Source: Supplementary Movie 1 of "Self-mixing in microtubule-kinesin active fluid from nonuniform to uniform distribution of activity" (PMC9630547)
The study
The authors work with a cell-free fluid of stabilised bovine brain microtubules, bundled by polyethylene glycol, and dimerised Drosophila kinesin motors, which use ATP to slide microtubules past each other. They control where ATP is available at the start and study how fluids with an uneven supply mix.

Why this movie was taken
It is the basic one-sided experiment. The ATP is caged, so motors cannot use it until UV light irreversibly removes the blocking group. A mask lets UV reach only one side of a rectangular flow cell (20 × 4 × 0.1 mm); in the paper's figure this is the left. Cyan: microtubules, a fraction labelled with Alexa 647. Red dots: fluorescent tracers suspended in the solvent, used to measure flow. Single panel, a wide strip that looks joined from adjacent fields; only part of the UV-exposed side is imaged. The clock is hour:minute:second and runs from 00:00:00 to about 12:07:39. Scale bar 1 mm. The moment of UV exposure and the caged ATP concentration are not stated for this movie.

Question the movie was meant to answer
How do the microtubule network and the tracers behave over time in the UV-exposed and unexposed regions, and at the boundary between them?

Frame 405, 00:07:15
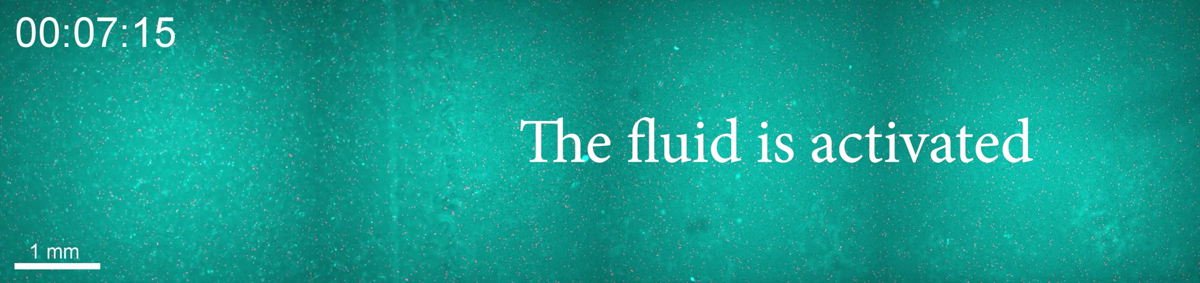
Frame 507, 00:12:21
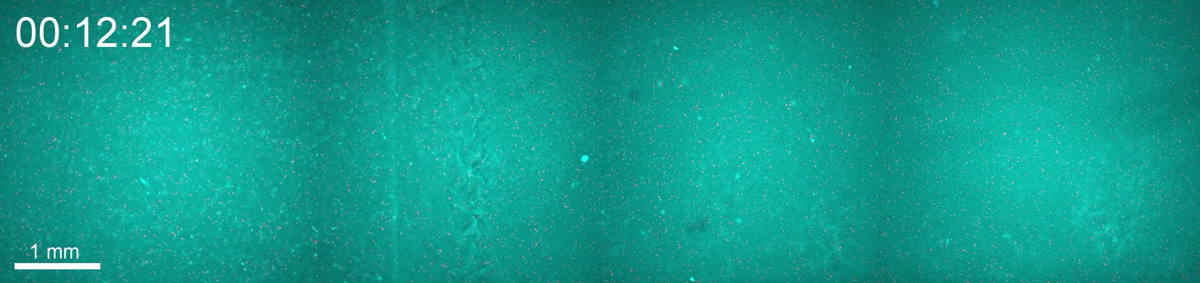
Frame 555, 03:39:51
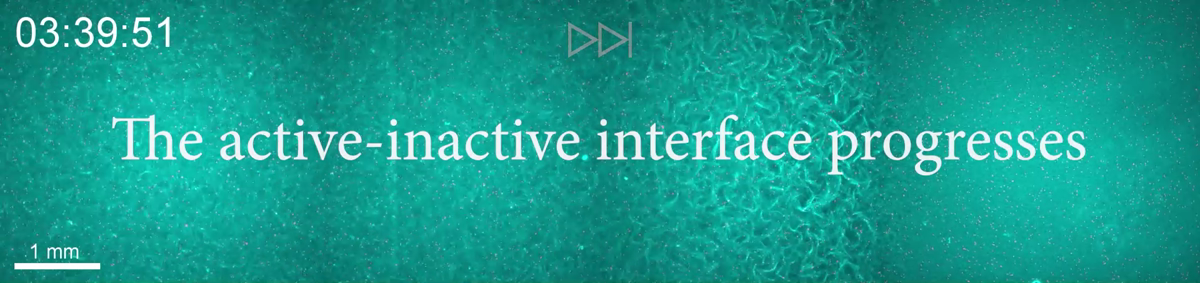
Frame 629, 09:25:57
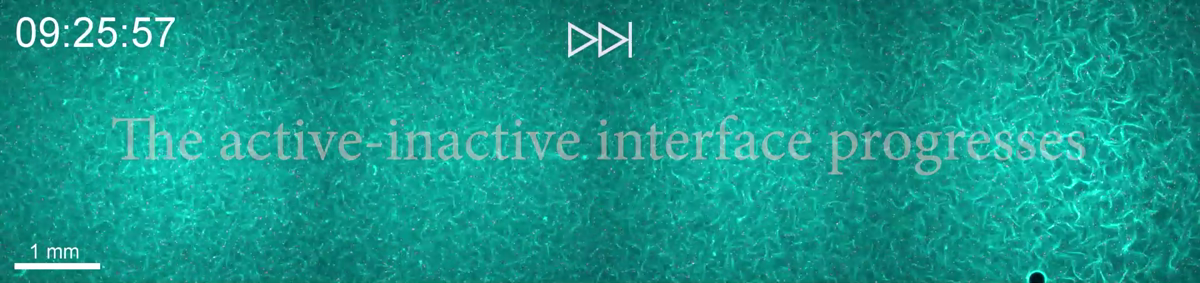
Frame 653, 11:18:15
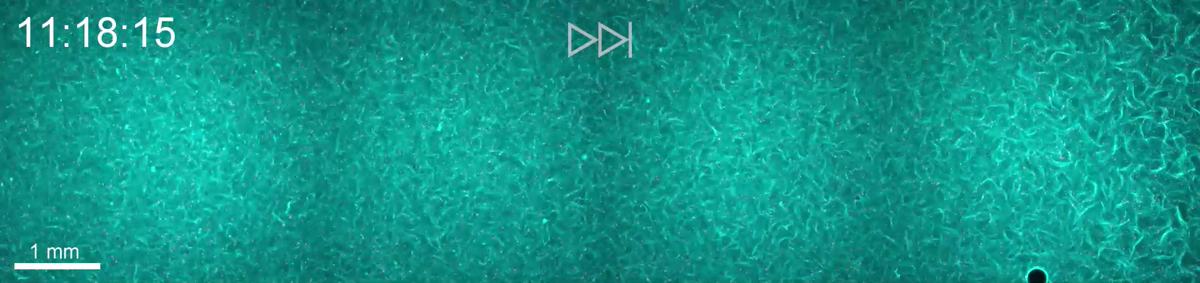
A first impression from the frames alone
Re-entrant texture: the invaded network goes from smooth gel to coarse folds, then to fine haze, then back to short bundles. Seen: network just past the mask edge is smooth, then folded and cracked at 7-12 minutes. It is a fine haze at 01:56:54, when the coarse band has moved on, and is filled with short curved bundles by about 05:32 and later. The UV-exposed side makes the same late change from haze to bundles over the same hours. Inference: if bundle texture depended only on local ATP, the late re-coarsening would need ATP to fall on both sides of the edge. Simple diffusion should lower ATP on the exposed side but raise it, or hold it steady, just past the edge. A similar change on both sides therefore argues against dilution alone. It points to a process acting everywhere: ageing by depletion bundling, motor loss, or ATP consumption. Local age since activation could be separated from total time since sample preparation.

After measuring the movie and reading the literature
Invaded gel folds, smooths, then slowly regains texture
In one movie, fuel spreading into a sleeping microtubule gel makes it fold and then smooth out, after which its bundles slowly stand out again over about ten hours, in step with the side fuelled from the start; dilution of the fuel does not explain this, but the real cause was not tested.

What cannot be tested comes first. There is one long movie of one flow cell, with no fully exposed cell, no late ATP addition, no depth scan and no ATP sensor. The sequence is seen; its cause is inferred.

The first reader saw masked gel pass from smooth to folded, to haze, and back to visible bundles. With text, scale bar and tracers excluded, that order is real near the mask. Contrast 0.5-2 mm past the edge rises from 2.7% to 4.8% at half an hour, dips to about 3.6% at two hours, then climbs to about 7% by eleven hours (images). Four of four masked columns dip and rise again, and three of three exposed columns rise. Slopes are 0.30 and 0.33% per hour on the two sides. Unfuelled gel in the same frames stays flat, so this is not a general display drift. Farther out, the late rise is weak, and the final jump at 12:00-12:07 is probably compression.

The late stage is not a return to large folds. Half-length stays near 32 µm: bundles stand out more strongly at a similar scale, gradually from about two hours.

I read this as two processes. The first is local: ATP arrives, and the crosslinked gel folds and melts as the front passes. The authors describe the melting. The second is a slow change in running network on both sides.

The reader's argument against dilution alone holds: calculated ATP falls modestly inside the exposed area and rises past the edge, yet texture moves alike. Among the reader's alternatives, passive bundling is disfavoured, because unfuelled gel shows no rise for four hours, though a pinned gel might hide it. Ageing is the leading inference, not a demonstration.

Several results count against it. The slow, low-ATP far zone stays the most textured, and the invaded strip slightly exceeds the exposed strip in four of four late time bins, so ATP still matters. My exposed-side speeds fall only slightly, while Fig. 1d shows a clear fall from 2:45 to 12:50, which fuel consumption could also produce. Movie 5 gains strong texture within fifteen minutes. A no-consumption profile fits the twelve-hour speeds, but weakly and with too high an ATP value.

The paper shows the images and speed maps but normalises speed and, where I could read it, does not measure texture. Ageing of K401 fluids and ATP-dependent fluidising are in print. This is a small new case of a known kind, unreplicated.

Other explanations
(a) ATP dilution alone: about 5%. Wrong direction past the edge and small on the exposed side; the paper's model keeps exposed-side speed nearly flat at these times (Fig. 3b).

(b) ATP or regeneration-fuel consumption throughout: about 20%. For: Fig. 1d shows exposed-side speed lower at 12:50 than at 02:45, and low-ATP zones are more textured. Against: 12 h speeds fit a no-consumption profile with ample ATP on both sides, but weakly; the fit gives 10 mM, above the 8 mM maximum used, and the tracer links are gated. Whether ATP is regenerated could not be read (served Methods end early).

(c) Passive depletion bundling with sample age: about 5%. Unfuelled gel shows no contrast rise for over 4 h, though pinned gel may be unable to show it.

(d) Redistribution in depth or release from the walls: about 10%. Not testable in one plane.

(e) Compression or display artefact: under 5% for the trend; probable for the last step at 12:00-12:07.

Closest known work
Nearest: PMC10165807 (opened by keyword). Light-switched kinesin fluid; K401 plateau speed falls over cycles, compared with ageing in conventional K401 fluids (its ref. 28, not opened), and depletion-induced contraction is reported. Same: K401 fluids age over sample life. Differs: speed rather than texture, and no ATP front.
PMC9617906 (opened by keyword): motors fluidise or stiffen gel depending on ATP. Same: basis for stage 1. Differs: initial instability, no hours-long drift.
PMC8263611 (opened by keyword): network structure in droplets; no texture drift found in the passages read.
PMC9835929 and PMC11268426: abstracts only.
Left as new: only the description of the dip and the parallel slow contrast rise on both sides of an ATP front, from one movie.

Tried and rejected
Correlation length as the measure of coarsening: flat or slightly falling, so contrast is reported. Window cross-correlation speeds: windows larger than the eddies; they showed no late slowing by tracers (about 1.0-1.1 early, 0.7-1.15 late) and slight late slowing by network (about 0.9 to 0.7); replaced by nearest-neighbour tracer links, gated at 3 px with 74-84% matched, so absolute speeds are approximate. Speeds during fast-forward: impossible at about 560 s per kept frame. Lag between strips (invaded leads by 0.7 h): uncertainty not estimated, not used as a clock test. Claim of uniform late texture across the field: dropped, because the slow far zone is more textured. Movie 5 as a long-term control: too short.

